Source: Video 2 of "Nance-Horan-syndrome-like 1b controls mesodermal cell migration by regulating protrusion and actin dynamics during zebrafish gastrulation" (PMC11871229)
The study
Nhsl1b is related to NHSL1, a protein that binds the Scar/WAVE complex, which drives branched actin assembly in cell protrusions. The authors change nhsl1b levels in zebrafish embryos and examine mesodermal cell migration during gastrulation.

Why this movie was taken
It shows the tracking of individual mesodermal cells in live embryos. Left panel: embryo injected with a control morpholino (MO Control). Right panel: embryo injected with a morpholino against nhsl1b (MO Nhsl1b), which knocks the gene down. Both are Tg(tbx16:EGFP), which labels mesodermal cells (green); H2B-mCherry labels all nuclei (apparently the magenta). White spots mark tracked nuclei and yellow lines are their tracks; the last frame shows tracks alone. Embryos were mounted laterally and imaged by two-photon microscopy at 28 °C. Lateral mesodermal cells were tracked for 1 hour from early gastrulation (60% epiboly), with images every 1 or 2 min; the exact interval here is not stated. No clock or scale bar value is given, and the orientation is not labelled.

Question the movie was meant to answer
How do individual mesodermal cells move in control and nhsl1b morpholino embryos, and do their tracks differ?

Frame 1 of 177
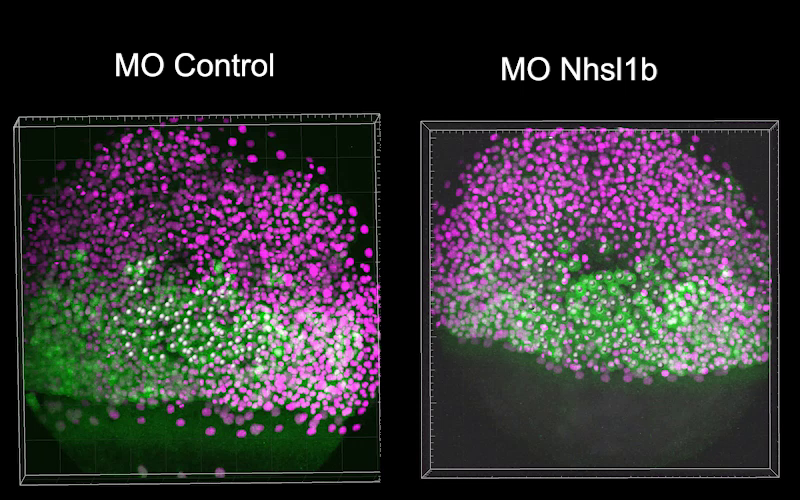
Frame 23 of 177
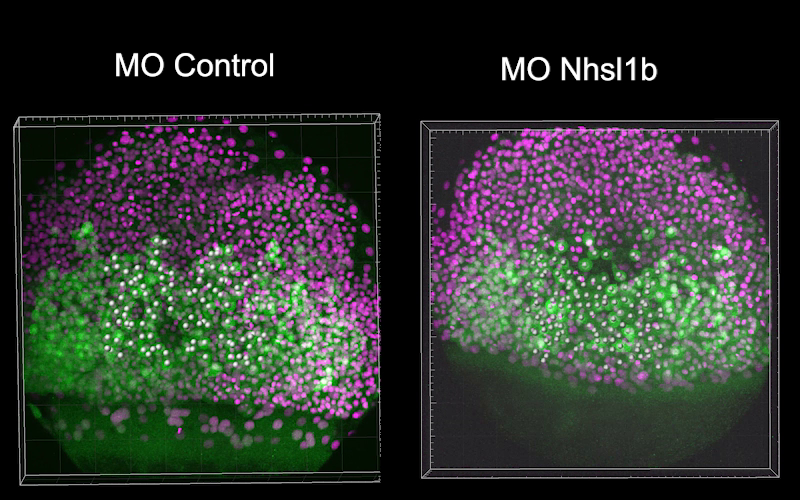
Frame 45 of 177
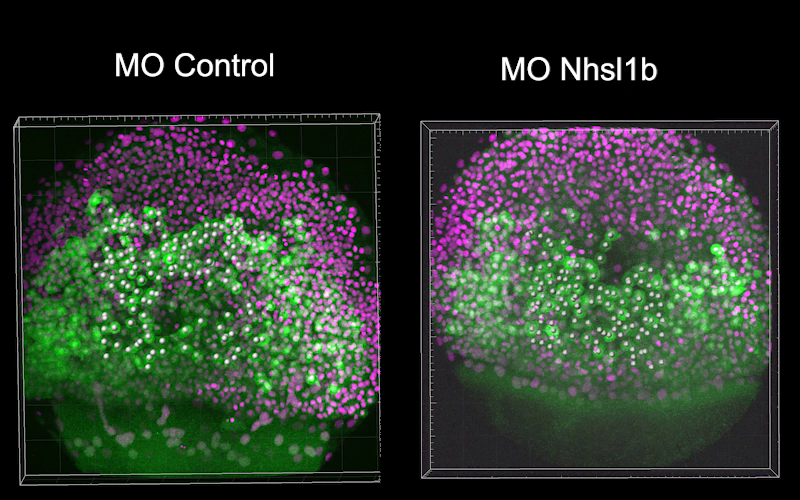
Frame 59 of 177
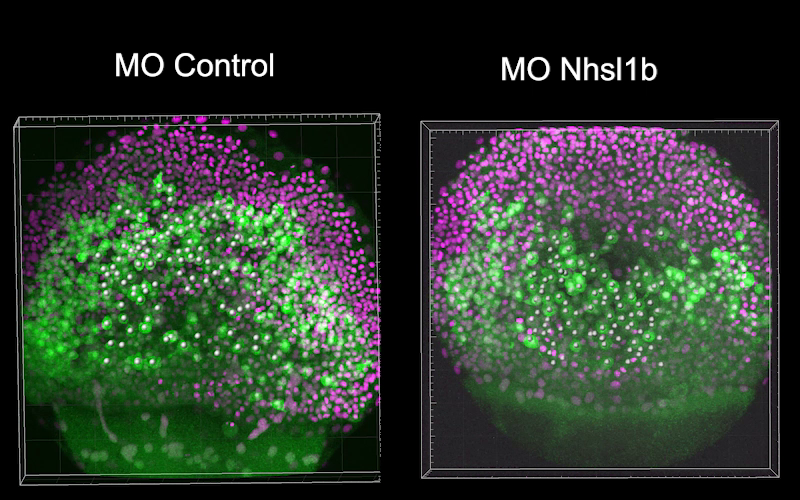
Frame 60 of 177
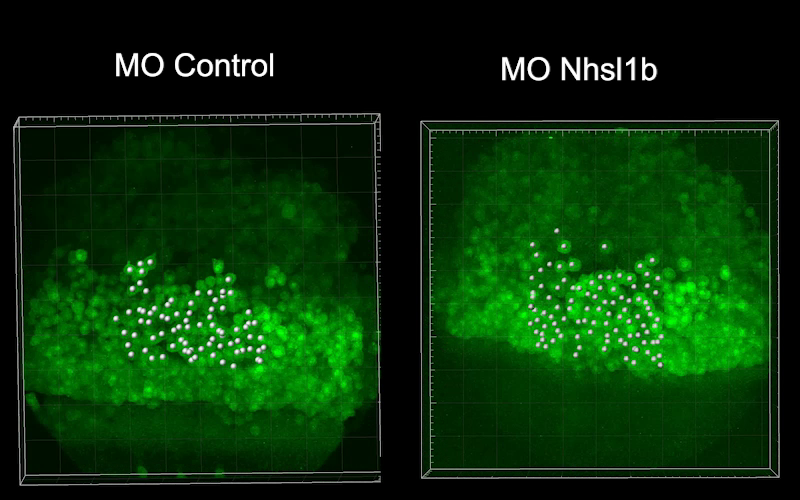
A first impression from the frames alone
The knockdown migration deficit is regional: the centre stalls while the flanks keep climbing. In the frames, the central front keeps a deep notch and late tracks slip back. The untracked flanks, most clearly the one opposite the stalled bright cells, rise and show elongated or pointed cells. Knockdown of a protrusion regulator would be expected to act on all cells, so a local deficit is unexplained. Inference: it could reflect uneven morpholino dose, different dorsoventral positions with different guidance or density, a pre-existing local gap, or embryo curvature. Tracking covers only the central block, so a mean speed from it may not describe the whole mesoderm.

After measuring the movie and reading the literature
Knockdown slows migration broadly, not only centrally
In the one knockdown embryo shown, the front of migrating mesoderm keeps a central notch, but tracking cells against the tissue above shows slowing at the left early and in the centre and right later, so the movie does not show a deficit confined to the centre.

During zebrafish gastrulation, mesoderm crawls toward the animal pole under ectoderm moving the other way. The first reader saw that nhsl1b knockdown stalls only the centre of this sheet, behind a notch, while both flanks climb. The claim needs three tests: flanks faster than centre, an excess over the same contrast in control, and repetition.

The first two mostly went against it. Relative to local ectoderm, knockdown cells advance 55 px per hour-long run on the left, 46 in the centre and 27 on the right; control cells advance 65, 70 and 51. The right flank is slower than the centre, by the same amount in control. The left-centre contrast exceeds control by 14 px, with an interval from 30 to -3 px. In the first half hour the left is the most affected region (36 px below control); only in the second half does it approach control while centre and right lag. An earlier analysis with a narrower front zone gave a stronger left-centre contrast, but used one ectoderm speed for the hour and missed this reversal.

What remains true is the outline: the notch column does not advance, while the left and far-right columns move about 60 px. But the notch is a poor marker. At its darkest point both channels fall to yolk level although ectoderm should lie above it, and the control has a similar hole behind its front. A stack starting below the dome's top is the simplest inference, though the patch drifts and I cannot see depth. The late slip-back is mostly passive: the spots drift by at most 13 px vegetally while ectoderm descends more than 40.

Repetition fails in the one other movie that can test it: the Movie 1 knockdown starts concave and its middle fills in. Stills show uneven knockdown fronts, leading on the left with two morpholinos and on the right with Cas13d.

The paper reports the broad slowdown and plots per-embryo means and a central track block; I found no regional analysis in passages read, nor in literature searches.

So in 1 control and 1 knockdown embryo the slowdown is broad and shifts with time. Its cause, and any regional need for the gene, are untested. The useful remainder is a caution that a central block or a single front line may not describe the whole belt.

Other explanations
(1) Notch purely from a z-stack starting below the dome's top. For: yolk-level signal in both channels, central loss of ectoderm-like tracks in both embryos, dark patch also in the Movie 1 knockdown (42-47 against 71-85 at the sides). Against: the dark patch moves (y 232 to 262, fr 15-56), and slow cells are visible beside it. The needed z data are not available. As a contributor to the notch 0.6; as explanation of cell speeds 0.1. 
(2) Region-specific need for nhsl1b, one side spared. For: second-half contrast; Fig 2A stills with two morpholinos lead on the left. Against: first-half reversal, Movie 1, Fig S3B leading on the right, n=1. 0.05. 
(3) Uneven morpholino dose. Morpholino was injected at the 1-cell stage, which argues against a sharp regional difference (inference); no dose tracer in the movie, untested. 0.05. 
(4) Roll or foreshortening alone. KD ectoderm speed is similar left to right over the hour (35, 35, 31), which argues against it for the left-centre contrast; it explains most raw slip-back. 0.05. 
(5) Ectodermal GFP counted as mesoderm on the right: likely contributes (10 of 41 tracks), and the right value ranges -10 to -39 with settings.

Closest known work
PMC11871229 (opened; source) is nearest: same embryo and same overall slowdown, uneven knockdown fronts visible in its stills; it does not measure regions. Left as new: only an unreplicated second-half left-centre contrast in one embryo. PMC9473572 (opened, passages): ventrolateral mesoderm speed is highest at the leading edge and falls with time, under Toddler guidance; different gene, no left-centre-right contrast in passages read. PMC5679751 (opened, passages): toddler mutants slow ventrolateral mesoderm; different gene. PMC8478917, PMC10272187, PMC6023614: search openings only, not opened.

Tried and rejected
Central-only deficit with both flanks spared: rejected, right is slower than centre in KD and control. My earlier reading that the left flank is spared throughout: withdrawn after the time split, since it is the most affected region in frames 1-30. A first time-resolved table had already hinted at this: KD first half left -48, left-centre -79. True backward migration late: not supported. Window-based flow mixes tissue layers and was replaced by tracks. The threshold-30 run in a check stopped with an error. Pointed or elongated left-flank cells were seen by eye, not measured. Tracks were treated as independent, so intervals describe one embryo and are too narrow for any wider claim.

